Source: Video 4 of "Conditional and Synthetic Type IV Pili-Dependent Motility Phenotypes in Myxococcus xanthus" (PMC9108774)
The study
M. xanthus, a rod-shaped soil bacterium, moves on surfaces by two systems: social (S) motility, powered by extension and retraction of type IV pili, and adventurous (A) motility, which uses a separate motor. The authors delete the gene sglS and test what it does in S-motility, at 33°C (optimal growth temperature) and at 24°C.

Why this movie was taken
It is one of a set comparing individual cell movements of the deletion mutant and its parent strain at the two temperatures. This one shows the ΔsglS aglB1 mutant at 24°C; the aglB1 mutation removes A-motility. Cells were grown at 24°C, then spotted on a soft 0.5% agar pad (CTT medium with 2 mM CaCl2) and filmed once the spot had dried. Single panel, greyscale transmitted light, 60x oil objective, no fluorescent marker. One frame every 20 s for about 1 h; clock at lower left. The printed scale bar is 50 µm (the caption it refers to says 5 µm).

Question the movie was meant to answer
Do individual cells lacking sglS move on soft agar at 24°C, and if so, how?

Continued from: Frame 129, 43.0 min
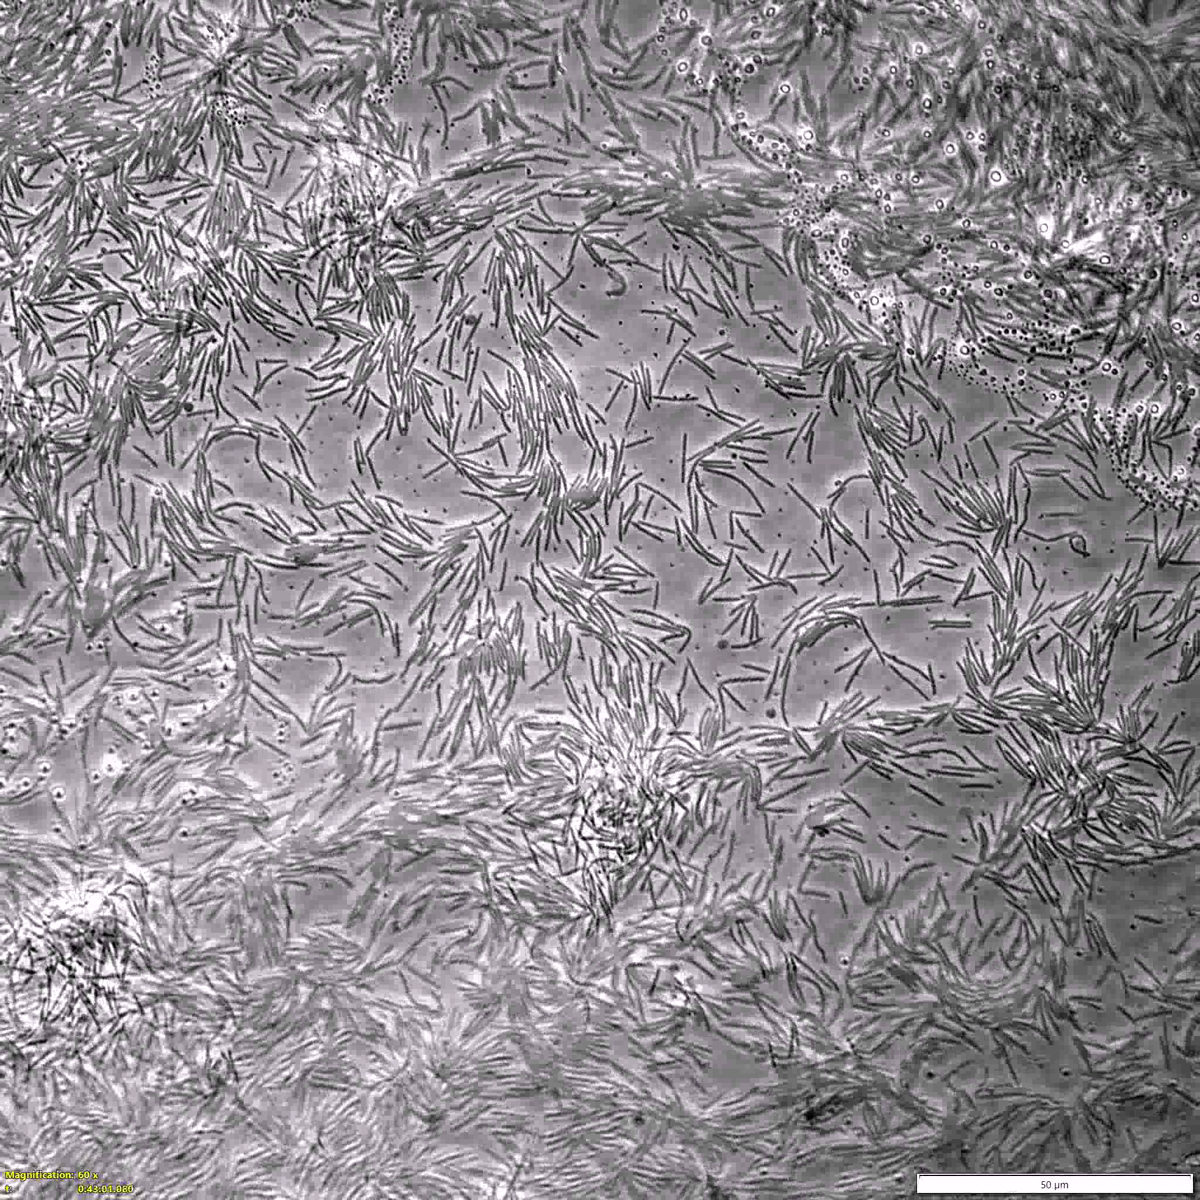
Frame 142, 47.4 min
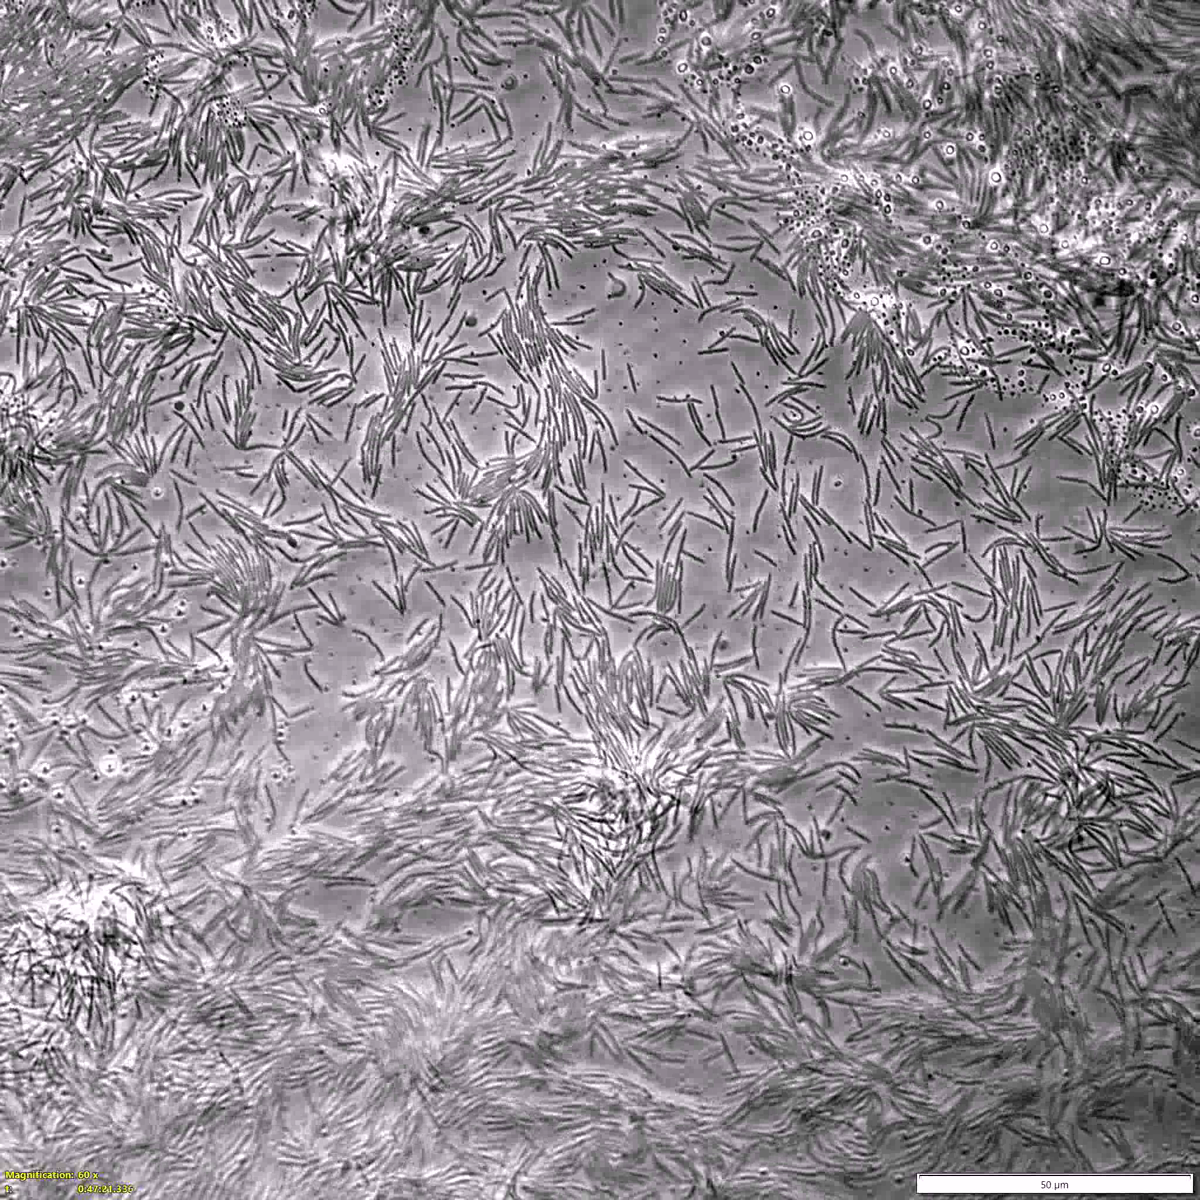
Cells lacking SglS now push into the clearing from its upper-left edge while links elsewhere come apart. Cells between the left-hand mass and the upper-left heap start out crossing one another, close ranks by about 45.0-46.0 min, and form a thick slanting stream into the open agar. Beside it, the raft under the heap splays; cells there converge into a fan by 46.0 min, whose pointed front then gains very roughly 12 µm by 47.4 min. Poles pulling toward shared neighbours or exopolysaccharide would probably produce this gather-then-advance sequence.

The long bundle in the clearing bows into an arc by 44.3 min and straightens by about 46.0 min, and its foot then curls and splays into fans. It stays a recognisable stream throughout, though its members may be exchanging. The bridge between the central and right-hand heaps opens again, and the chain beside the left-hand mass breaks up. The upper band persists but loosens, and the hooked cell beneath it still has not moved.

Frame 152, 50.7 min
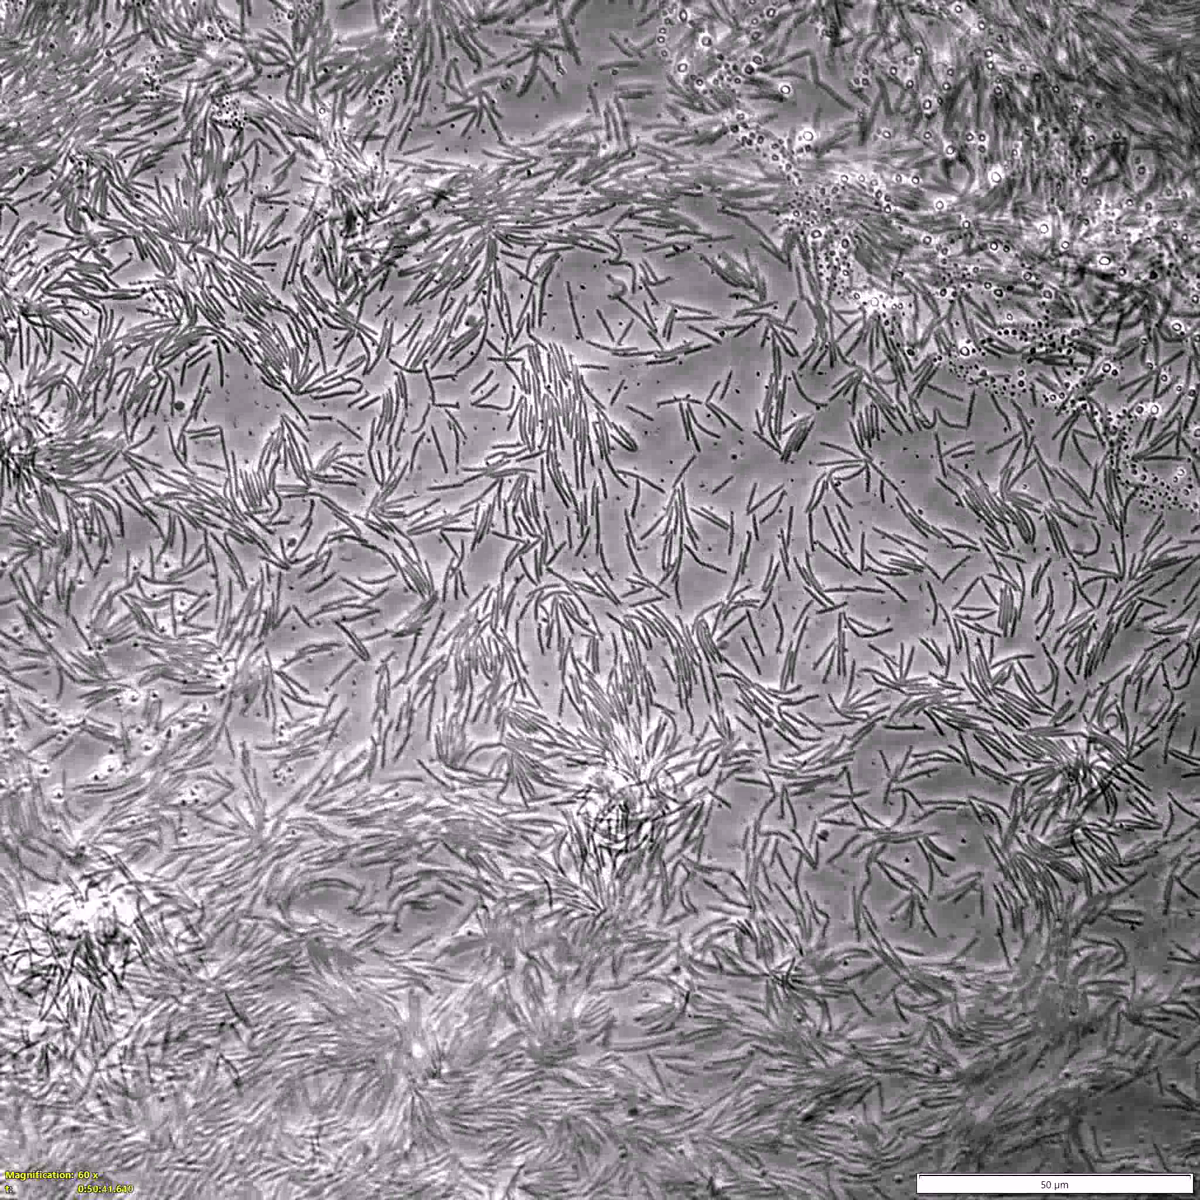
Cells lacking SglS now turn advance into recruitment: the slanting stream beneath the upper-left heap thickens while its front barely moves. Loose cells along its flanks align with it, mostly by 49.7 min, making a broad, packed body, probably through pilus contacts, with crowding holding the alignment. The neighbouring fan does the reverse. Its advancing cells spread into a star by about 49.0 min, then separate into short groups, so the gather-then-advance sequence ended in partner exchange.

Below, chains from the left-hand mass join into a loose, staggered line very roughly 60 µm long. The bundle in the clearing loses its curled foot and widens into a side-by-side raft. The upper band packs more densely again, and short groups partly restore the line between the central and right-hand heaps, adding some weight to a favoured path.

The hooked cell stays put although several rods now lie close by, which makes it more likely immotile than merely out of reach of neighbours.

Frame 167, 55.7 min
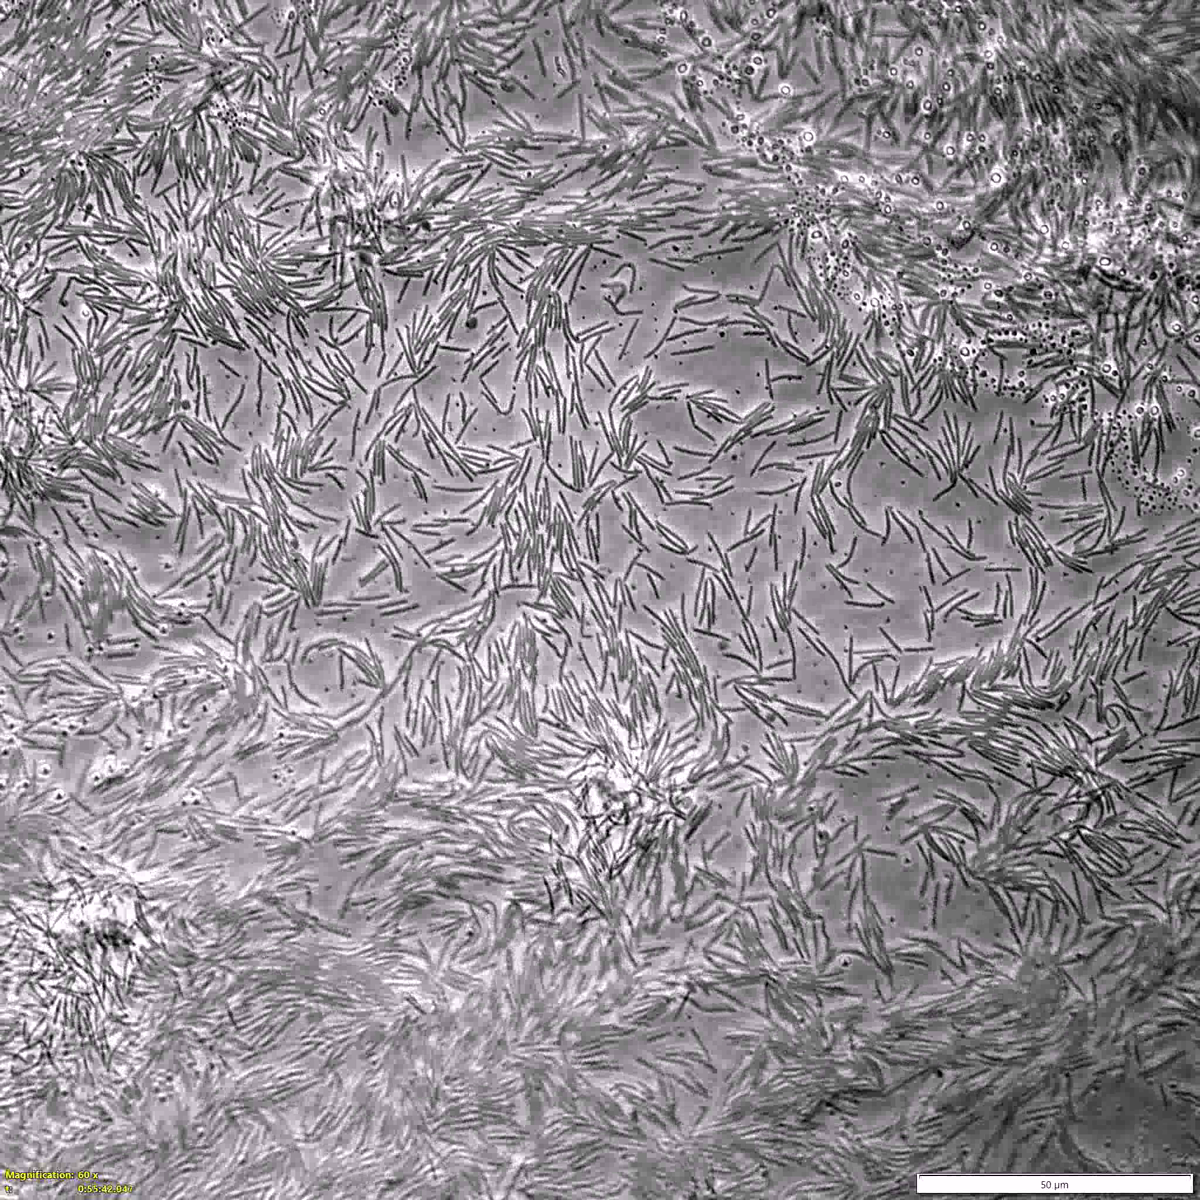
Cells lacking SglS now reinforce some long links while abandoning others. The line between the central and right-hand heaps closes into a slender, nearly continuous file by about 52.4-53.0 min, then thickens into a packed band at 55.7 min that continues up along the edge of the clearing. Its return along much the same course strengthens the case for a wet or polymer-lined path, with pili probably recruiting cells onto it.

Beneath the upper-left heap, the slanting stream sheds part of its front as a small raft by 52.4 min, and a thin string of cells briefly reaches across the agar near 55.0 min. The staggered line below it tightens at 51.7 min, breaks up, and leaves a steeper bundle in its place. The broad raft in the clearing narrows into a column leading down from the upper band.

The hooked cell remains in place while the file beneath it disperses. Near the hour, movement shows no obvious decline. With the clearing now fuller, most rods lie within a few micrometres of another, so travel by lone cells is harder to test here than it was early on.

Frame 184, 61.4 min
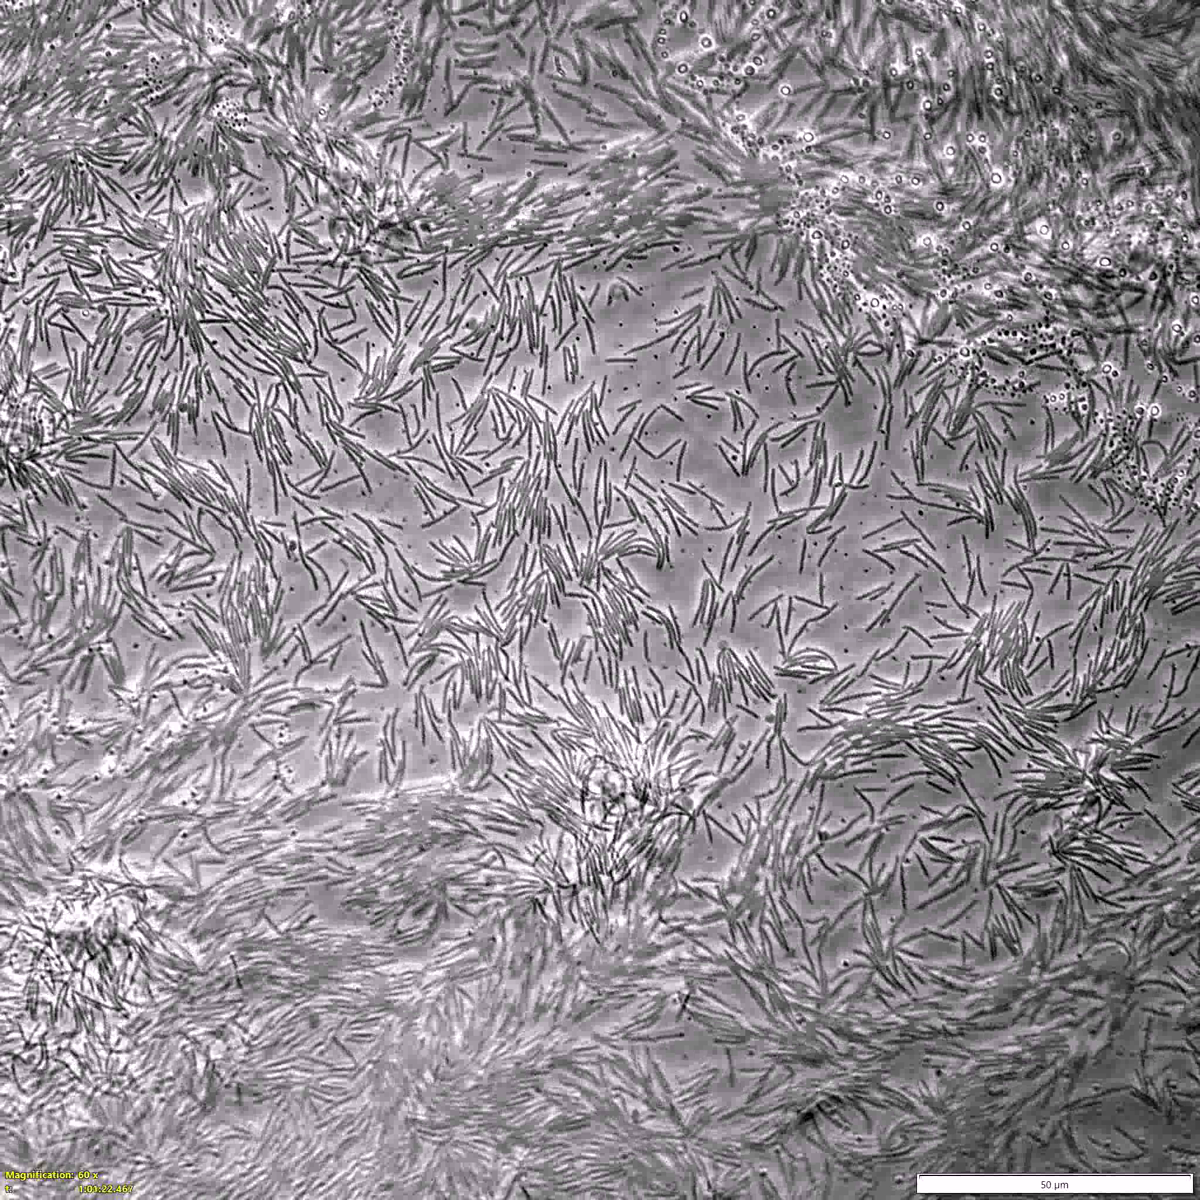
Cells lacking SglS are still remodelling their groups at the hour. Between the lower-left and central heaps, a loosely swirled layer closes its gap, mostly by about 58 min, and settles into a broader, aligned sheet. Just above, the curved group of cells opens and breaks by 57.7 min, while neighbours converge on a nearby hub and form a fan over it. Pilus contacts with cells or exopolysaccharide would probably drive both, with crowding helping to align the sheet.

The upper band thickens, but the column below it loses its continuity and splits into separate bundles. The band between the central and right-hand heaps bends into a compact arch, and its extension along the clearing becomes a separate raft. The hooked cell remains fixed.

The movie therefore shows vigorous movement without SglS at 24°C, mostly in groups but including single rods that travel several micrometres along their own axis without touching a neighbour. Those rods still had others within about a cell length, so movement beyond the reach of neighbours is not shown. Disabled A-motility makes pili the likely motor, but no pilus-less control is shown here.

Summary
In S-motility, type IV pili extend from a cell pole, attach to the substrate or to neighbours and their exopolysaccharide, and retract to drag the cell. With A-motility disabled, pili are the likely motor here. Cells lacking SglS were moving by 3.0 min, when a raft left the central heap as an aligned stream. Bundles then crossed the clearing (7.6 min), turned together as an S-shaped stream (12.3 min) and broke into fans, stars and smaller rafts (15.3 min). Single rods also travelled, one by about 9 µm along its own axis from 11.0 to 12.0 min without touching another cell. From about 20 to 60 min, the same cycle of gathering, advance and partner exchange continued, with links forming and failing around the clearing. Streams often grew more by recruiting nearby cells than by travelling far. The central heap was most compact near 25 min and the upper-left heap near 31 min, and both were looser by 61.4 min. The area of the clearing covered by cells rose from about 22% to 30%, mostly after 15 min. Probably this reflects redistribution from packed groups into a thinner, wider layer, with growth contributing little in an hour.

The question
Cells lacking SglS clearly move on soft agar at 24°C, mostly as aligned, rapidly exchanging groups. Among rods at least 1.5 µm from any neighbour that could be followed unambiguously, about 70% moved more than 1 µm in 20 s during the first 20 min, typically 2-3 µm and along the long axis, so individual cells move without body contact. They stayed within about a cell length of others, which fits earlier work: S-motile cells move only within a cell length of a neighbour (PMC4928896), and isolated cells rarely move on 0.3% agar (PMC3016331). Fixed round bodies and movement in differing directions argue against flow, and the speed argues against growth. The companion movies sharpen this. The same mutant at 33°C is almost motionless, in clumps as well as alone, although its field is sparser. The parent at 24°C remodels about as fast as the mutant here: successive frames 20 s apart correlate at about 0.40-0.46 for the parent and 0.48-0.55 for the mutant, a difference that density could explain. Loss of SglS therefore leaves S-motility largely working at 24°C but not at 33°C. Pilus retraction is inferred, because no pili or pilus-less control are shown, and reversals were not resolved at 20 s sampling.

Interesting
First, stars of cells meeting at their poles repeatedly precede streams (16.3–17.3 min), and a converging fan does the same (46.0–47.4 min). Poles pulling toward a shared neighbour or polymer deposit could make them staging points; wild-type cells gather on exopolysaccharide-rich spots on agar (PMC3016331). I am moderately sure of the pattern, less of the cause. Faster imaging with labelled pili and exopolysaccharide, plus *pilA* and *pilT* mutants, would test this.

Second, the bridge between the central and right-hand heaps re-forms along much the same line (34.7, 43.0, 50.7–55.7 min). Cells may follow deposited polymer, as wild-type cells follow exopolysaccharide trails (PMC3016331), or a wetter path, though heap positions alone could dictate the route; confidence is low to moderate. Polymer staining and statistics on path reuse would separate these.

Third, two curled cells, one by the right-hand mass and one beneath the upper band, stay at their spots for many minutes while neighbours stream past and sometimes press against them. They are probably anchored or immotile rather than waiting for contact; confidence is moderate. Following such cells with labelled pili, or freeing them, would tell which.

